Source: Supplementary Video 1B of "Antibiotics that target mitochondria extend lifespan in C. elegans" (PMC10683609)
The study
The authors give adult C. elegans drugs that act on mitochondria, among them the antibiotic doxycycline (an inhibitor of the small mitochondrial ribosome), and follow survival and several markers of ageing, including body movement and contraction of the pharynx (the muscular feeding organ).

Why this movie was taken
It is one of three videos (1A to 1C) from the doxycycline experiment, which compared vehicle control, 13 µM and 130 µM. The caption does not say which group this is; from the order it is probably 13 µM, but that is unsure. The worms are wild type (N2), on solid agar plates with FUdR (25 µM, stops eggs hatching) and heat-killed OP50 bacteria, kept at 20°C. They were treated from young adulthood for about 14 days (the methods say 13 and/or 19 days). Single panel, transmitted light on an EVOS imager, with no fluorescent marker; the yellow tint is not a label. Frame interval not given, no clock printed. The scale bar at lower left has a label that is hard to read.

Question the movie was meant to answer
At this age, how does the worm move its body, and does its pharynx pump, and how regularly?

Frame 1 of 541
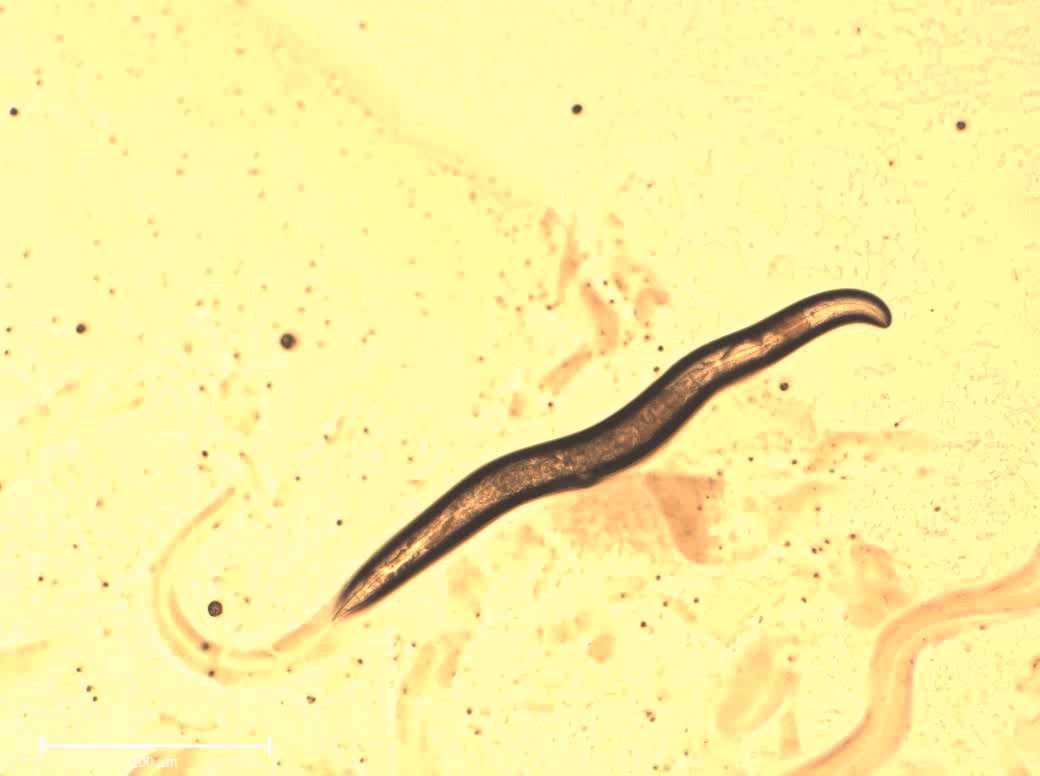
This is an aged adult *C. elegans* whose two muscle systems are to be compared. Body-wall muscle lies in dorsal and ventral bands beneath the cuticle. Motor neurons excite one side while inhibiting the other, so bends travel along the body and push the worm over the agar. The pharynx, inside the head, is a separate muscular pump with its own small nervous system; its contractions draw in bacteria, and the grinder in its rear bulb crushes them before they enter the intestine. Both muscles depend on mitochondrial ATP, and doxycycline limits synthesis of respiratory-chain proteins encoded by mitochondrial DNA. The movie therefore asks how well each still works after about two weeks.

The blunt, hooked end is the head and the finely tapered end the tail. The body holds shallow alternating bends with a sharper curl at the head, so body-wall muscle is still setting posture. The paler anterior interior probably includes the pharynx, ahead of the granular intestine; a small midbody bump is probably the vulva, which would put the head curl on the ventral side. A curved groove meeting the tail suggests that the worm crawled here head-first, though another worm could have made it. A single frame cannot show crawling or pumping.

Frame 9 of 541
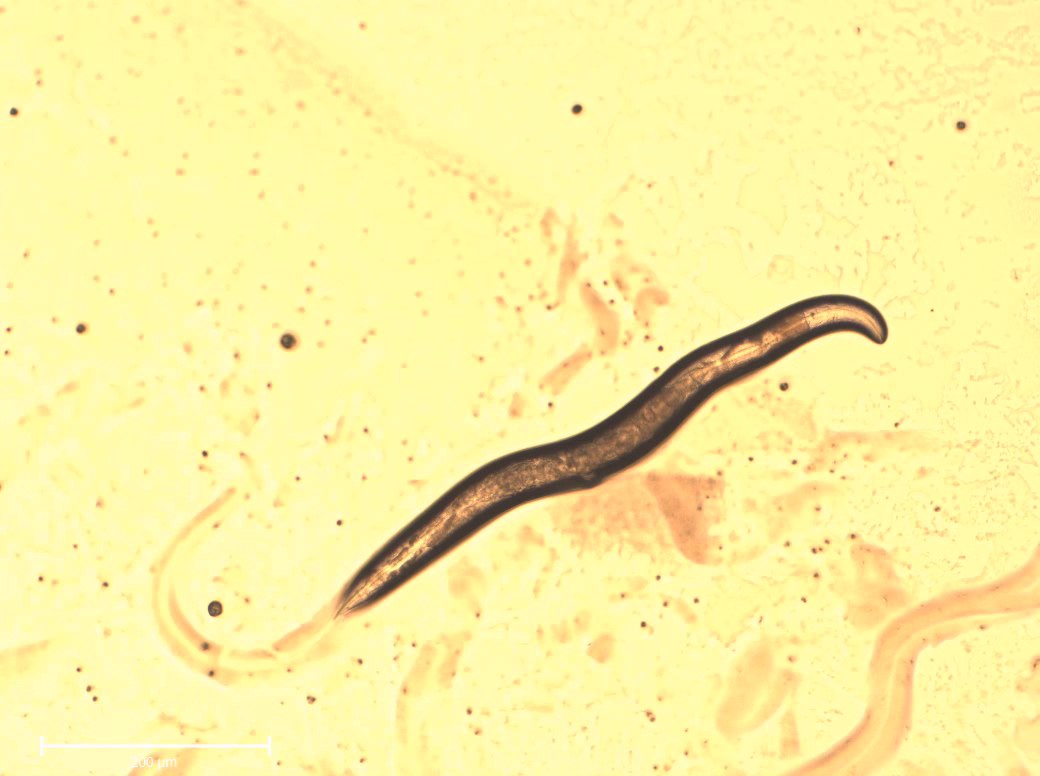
The worm deepens its ventral head bend, and its body starts to slide forward. The head and neck muscles on the inside of the curve are probably shortening as the opposite side relaxes. Motor neurons of the nerve ring, such as SMD, are known to innervate dorsal and ventral head and neck muscle and to take part in directional head bending (PMC8626090). The swing goes one way, mostly early, and is deepest near frame 8.

The trunk holds still at first, but from about frame 6 its interior and the tail tip begin to move headward together, by roughly 0.5% of body length, while the trunk bends keep their places on the agar. Body-wall muscle behind the head is therefore probably starting to contribute some thrust, although no wave can be seen passing down the trunk.

The pale anterior interior moves with the bending head, and nothing inside the pharynx changes shape or place along its axis. The pharynx is therefore probably between pumps, but so short a stretch cannot say whether it pumps at all.

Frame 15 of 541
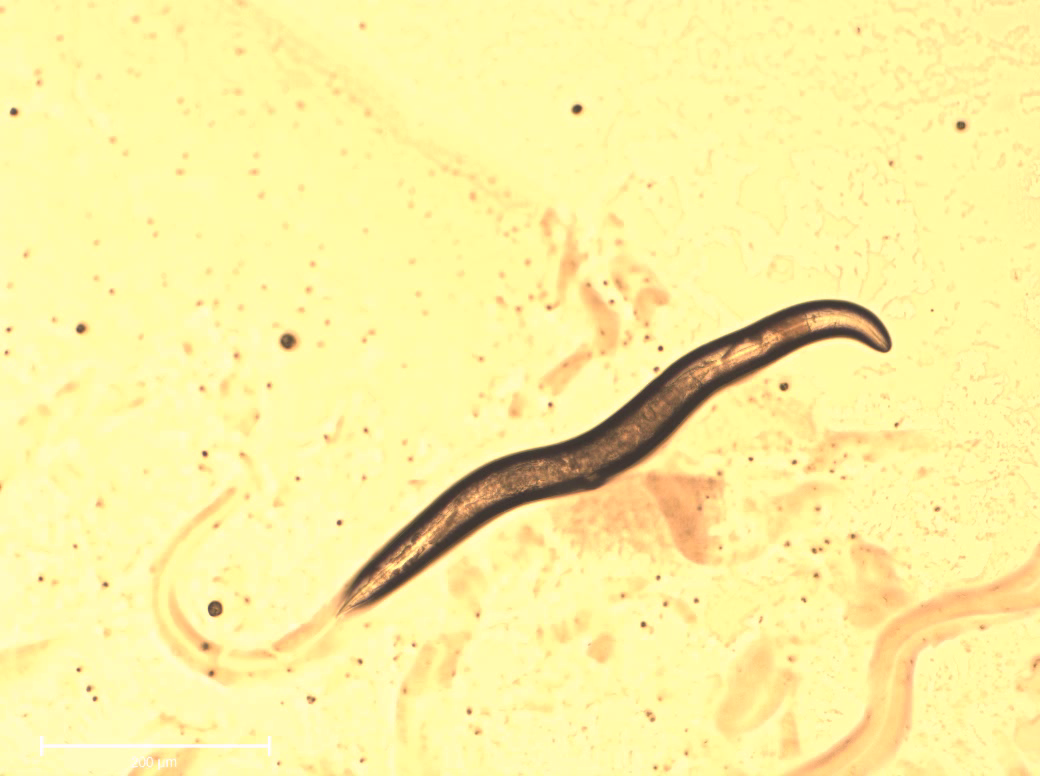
The worm keeps creeping forward: the tail tip draws up along the groove behind it, the midbody advances along the body's path, and the head reaches a little further. Because head, midbody and tail all shift the same way, this is whole-body sliding and not just another head swing. The advance is about 0.6% of body length, and the trunk keeps almost the same bends relative to the agar. The body is probably threading through them, as expected when body-wall muscle passes a bend tailward and the cuticle grips its groove. In other studies, B-type motor neurons are thought to sense local bending and pass that signal along the body (PMC6010301).

At the head, the tight hook relaxes into a broader arc whose crest lies further back, probably the start of that bend's passage into the neck.

Inside the head, the small dark mark just ahead of the pharynx–intestine step, probably the grinder, lengthens and shifts slightly rearward at the end of the interval. Contraction of the rear bulb is known to rotate the grinder (PMC7239488), so this may be the start of a pump stroke; one movement alone cannot settle it.

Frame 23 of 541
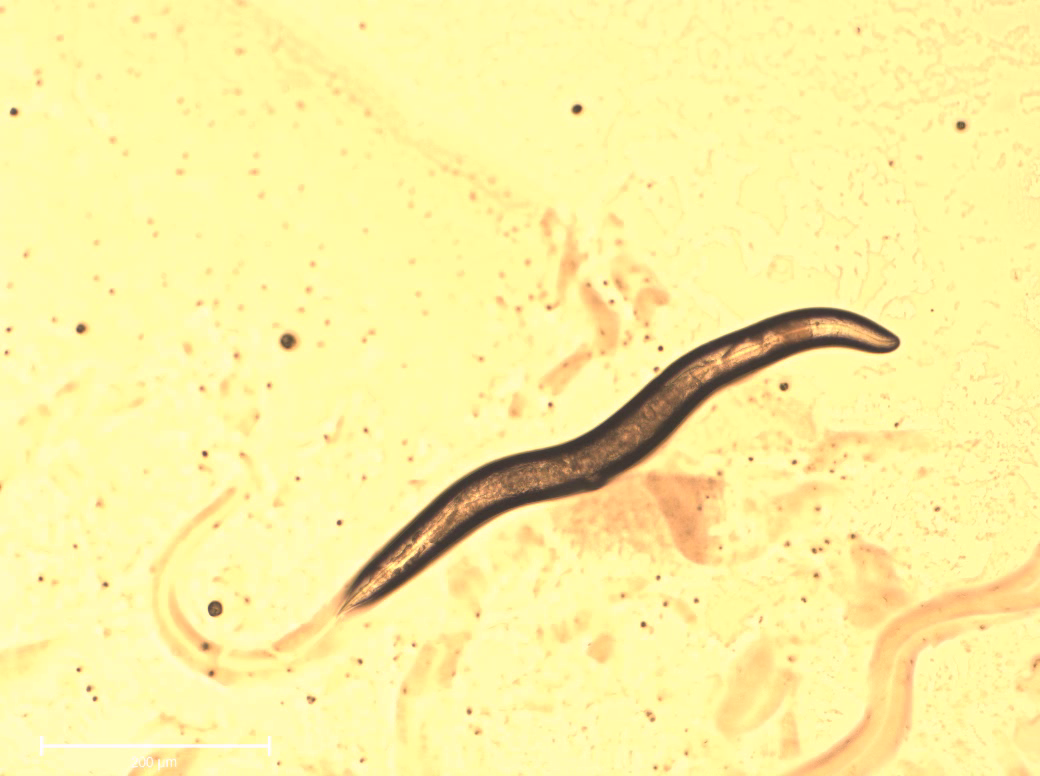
The worm lets out its ventral head bend while its creep slows almost to a stop. The nose swings steadily outward toward the probable dorsal side, and the arc flattens until the head's front end is nearly straight. The head and neck muscles on the inside of the curve are therefore probably relaxing as the opposite side shortens. The tail tip advances only about 0.1% of body length, so the nose's small outward reach comes mainly from unbending. The ventral bend does not simply unwind: its crest moves from near the nose to just ahead of the pharynx–intestine junction while becoming shallower, which supports a wave passing tailward.

That junction is probably the sharp step from pale to darker tissue, about one-seventh of the body length from the nose. Just ahead of it the probable grinder returns from its first rearward shift, then makes a second one near frame 21, about six frames after the first. Each lasts only a few frames and the junction does not move with it, so the rear bulb of the pharynx is probably pumping.

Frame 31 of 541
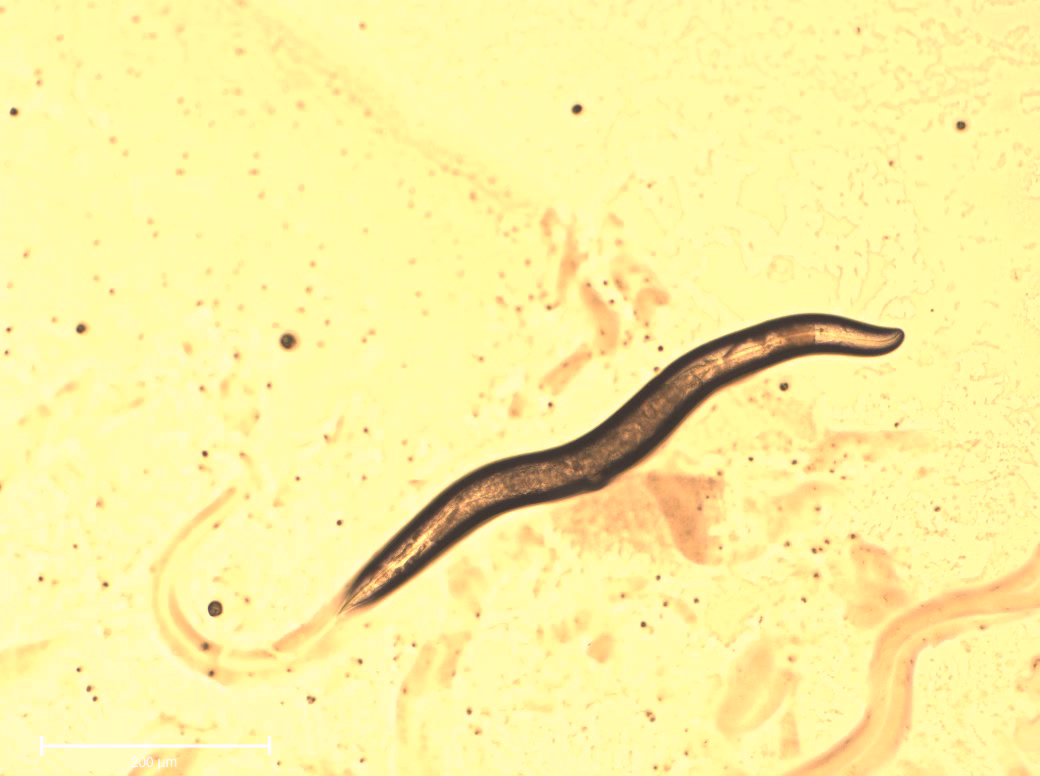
The worm carries its head swing past straight and begins a new bend the opposite way: the nose tip now turns up toward the probable dorsal side, while the remaining ventral bend lies behind it in the neck. Dorsal muscles at the very front of the head are therefore probably shortening as their ventral partners relax. The reversal develops gradually, so the head circuit still alternates between sides and controls the nose separately from the neck.

The crest of the ventral bend has now reached the pharynx–intestine junction, having moved through the tissue much further than the body has advanced. This makes a wave entering the neck more likely than a purely local search movement. The trunk interior and tail tip slide headward by another 0.2–0.3% of body length, so the weak creep continues.

The probable grinder shifts again near frames 27–29, but the junction also moves there as the neck bends, so this third stroke is less certain than the first two.

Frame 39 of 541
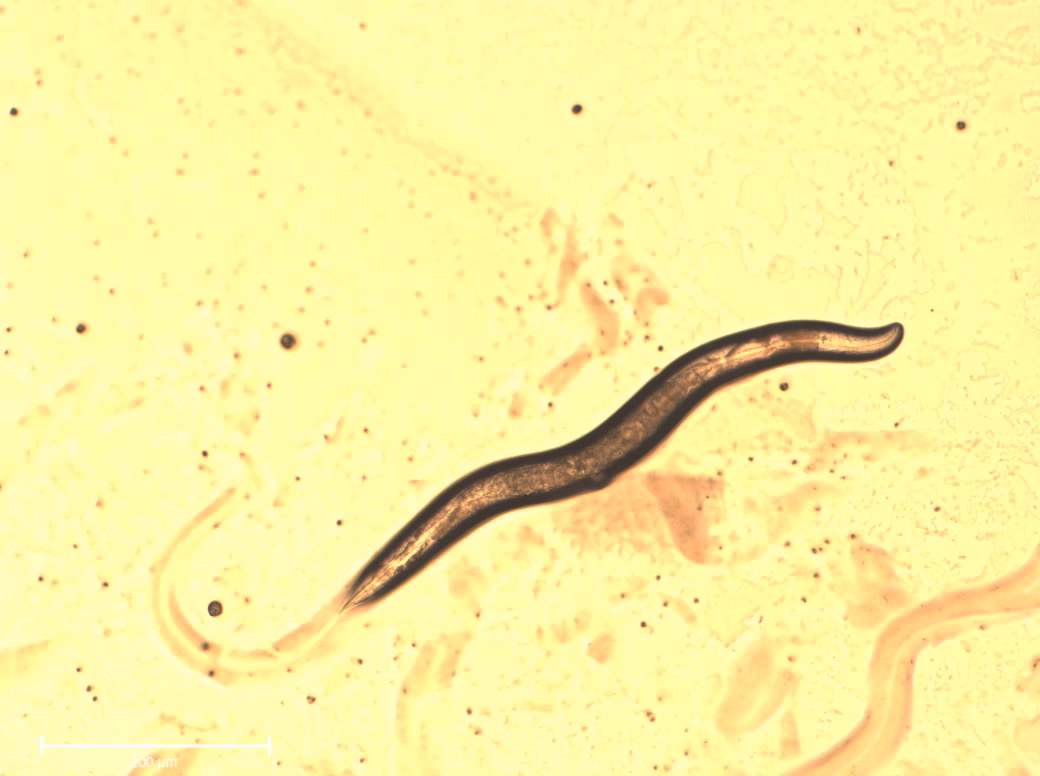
The worm strengthens the dorsal bend it has just begun and creeps forward a little faster. The nose curls further up while the rest of the head sinks ventrally, making a clearer S of head and neck. Dorsal muscles near the nose are probably shortening further, against relaxing ventral partners. The change builds smoothly in one direction, so the head motor circuit appears to be sustaining this drive, not twitching.

The older ventral bend now peaks behind the pharynx–intestine junction, so it has travelled from the nose into the neck. Stretch-sensitive coupling between motor neurons, proposed in other work (PMC6010301), could help to pass it on. Meanwhile the trunk interior and tail tip move headward by about 0.5% of body length through bends that stay fixed on the agar. The travelling neck bend is therefore probably accompanied by weak drive in the trunk, too small to count as normal crawling.

The probable grinder starts another rearward shift at the end of the interval, which fits continued but widely spaced pumping.

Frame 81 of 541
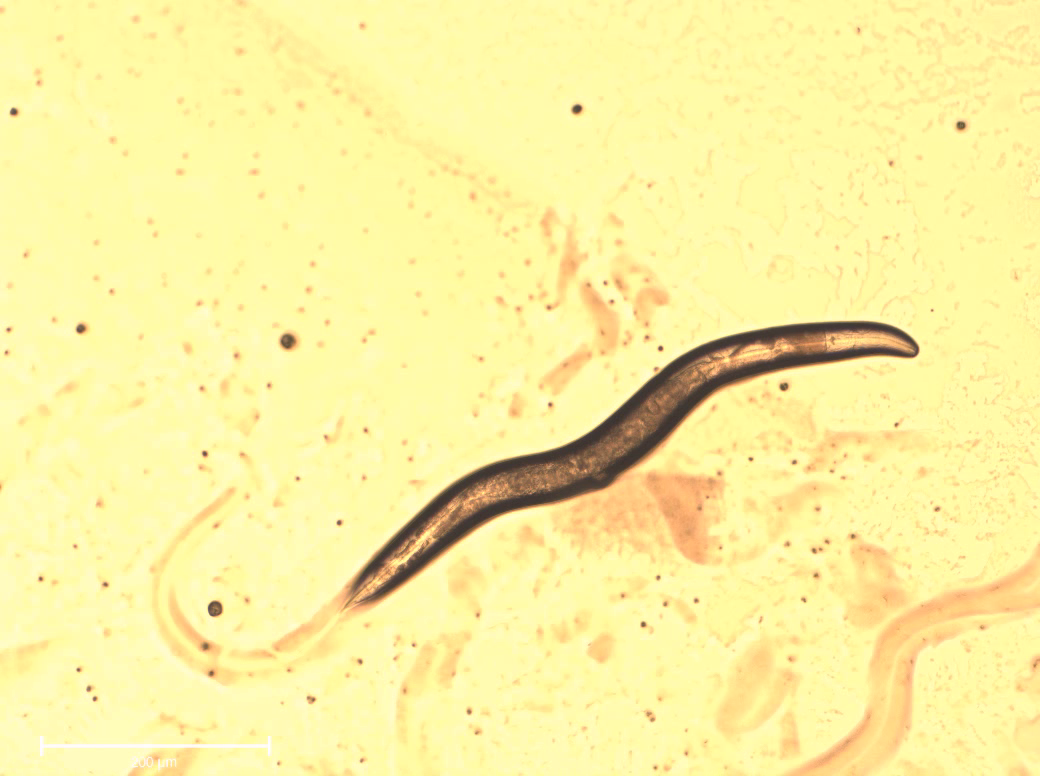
The worm completes another reversal of its head swing as its creep comes to rest. The dorsal curl peaks near frame 47, then unwinds through straight into a new ventral bend that peaks near frame 79. Ventral muscles near the nose are probably shortening as their dorsal partners relax. Ventral peaks are thus about 70 frames apart, so the head circuit still alternates sides after about two weeks.

The older ventral bend reaches its furthest point in the neck near frame 47 and then fades. The trunk's slide ends at about the same time, after a total advance of about 2% of body length, which links the creep to that travelling bend without proving that one causes the other. As the dorsal bend unwinds it also shifts back toward the pharynx–intestine junction, but it flattens out there and the trunk does not move.

The probable grinder makes at least four brief rearward strokes, near frames 39, 55, 61 and 80. The rear bulb is therefore pumping, with uneven pauses of 6 to about 19 frames between clear strokes.

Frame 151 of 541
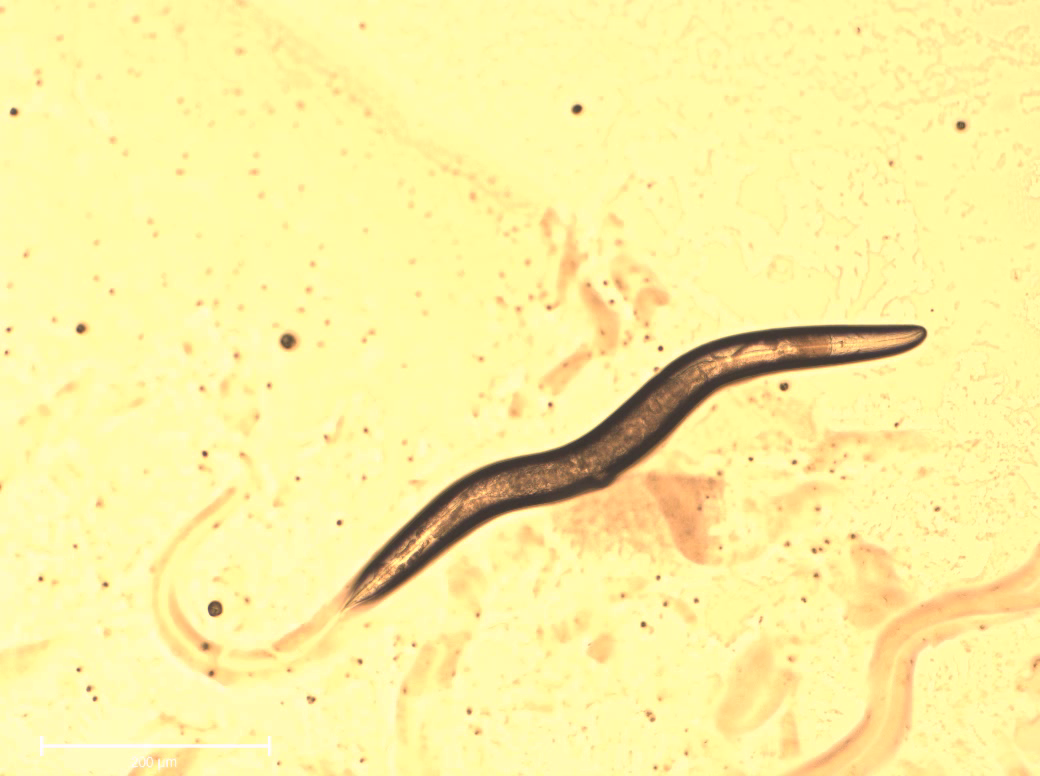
The worm's head circuit keeps alternating sides and its pharynx pumps repeatedly, while the trunk stays parked. The ventral nose bend unwinds through straight into a dorsal curl that peaks near frame 121, then swings to a slight ventral bend near frame 141 and begins to straighten again. This second cycle takes roughly 60 frames, close to the first, and its ventral excursion is smaller.

As the dorsal curl relaxes, it broadens back toward the pharynx–intestine junction and fades there. The trunk bends and tail tip hold still, so this repeat favours foraging-like head movement over a stalled start to crawling. Weak coupling into the trunk remains possible.

The probable grinder makes about ten rearward strokes, spaced 5–10 frames apart. Each lasts two or three frames, lengthens the mark, and leaves the junction almost in place. On average, tissue along the axis of the front bulb darkens at the same moment. In healthy worms, corpus and terminal bulb contract almost together at the start of a pump (PMC4791602), so these are probably whole pumps. Pumping is several times faster than head bending, so the two rhythms run separately.

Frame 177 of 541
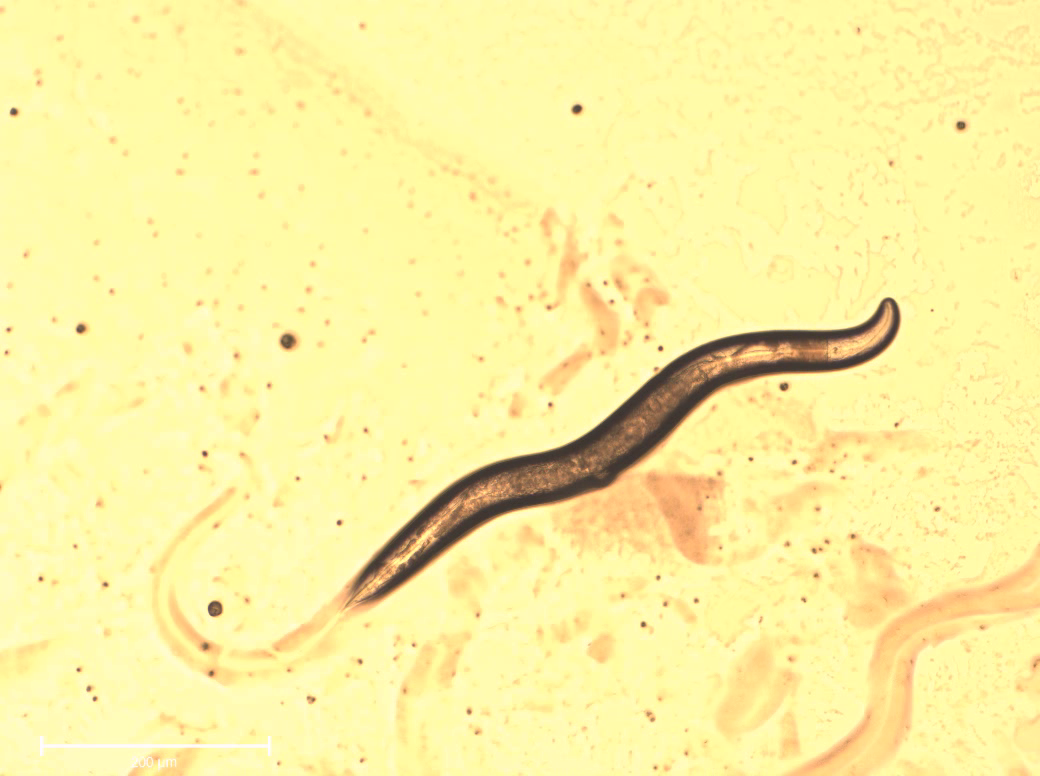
The worm's head circuit starts a third dorsal swing, and at the end the trunk just begins to stir. The nose passes from its slight ventral tilt through straight and curls dorsally, building smoothly and still deepening about 55 frames after the last dorsal peak. Dorsal muscles at the front of the head are probably shortening against relaxing ventral partners. The curl is already deeper than the earlier dorsal ones, so nerve and muscle there can still produce a strong, sustained contraction.

The bend begins near the nose and spreads back through the pharyngeal region, while tissue around the pharynx–intestine junction sinks slightly ventrally, probably as a passive counter-shift. The tail tip and trunk interior advance by about 0.2% of body length late in the interval, so the search movement may be recruiting the body.

The probable grinder makes clear strokes near frames 157 and 174, with a smaller one near 166. Between the first two it rests further forward for a few frames. Pumping therefore continues during the deepening head bend, at intervals of 8–10 frames.

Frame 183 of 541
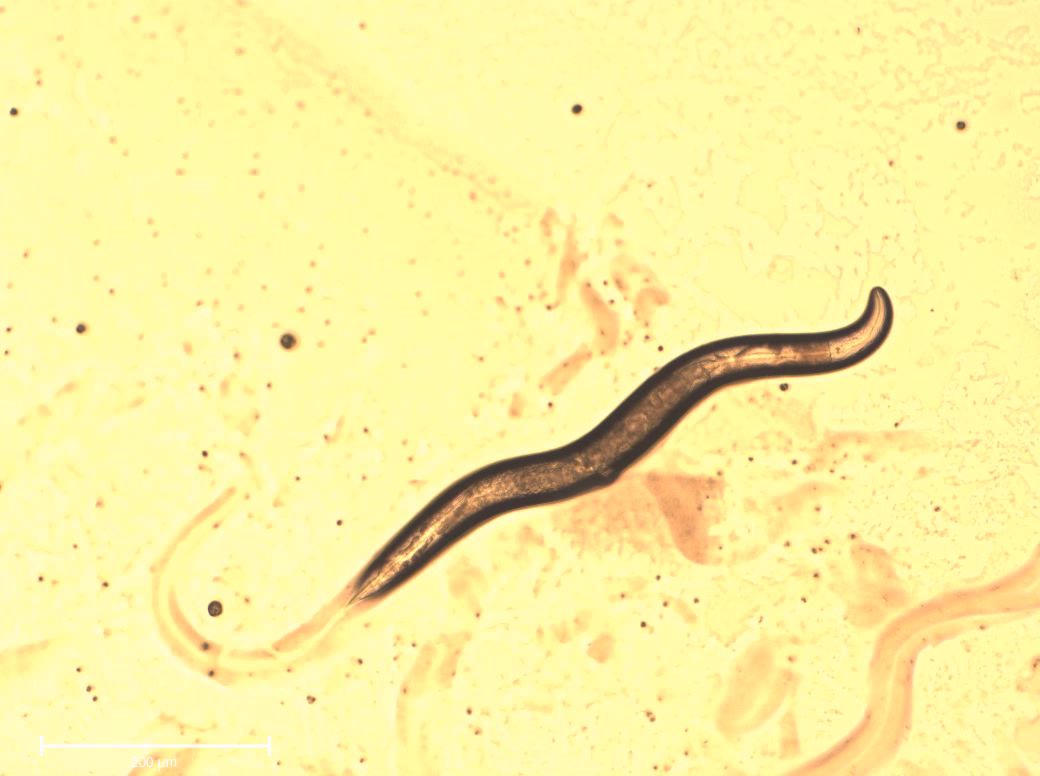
The worm deepens its third dorsal head bend, and its trunk creeps forward clearly. The nose curls up and back toward the trunk, slowing as it nears its deepest point, so dorsal muscles at the front of the head are probably still shortening under sustained drive. The bend now takes in most of the pharyngeal region and its rear edge has passed the pharynx–intestine junction, while the neck behind it straightens from its ventral bend.

The trunk interior and the tail tip move headward together by about 0.7% of body length within these six frames, and the trunk bends keep nearly the same places on the agar. This is about as fast as the earlier creep, which also accompanied a very deep head bend, so body-wall muscle behind the head is probably being recruited again. No bend can be seen travelling down the trunk itself.

The probable grinder rides along with the junction and makes no stroke in this short stretch, which is no longer than an ordinary interval between pumps.

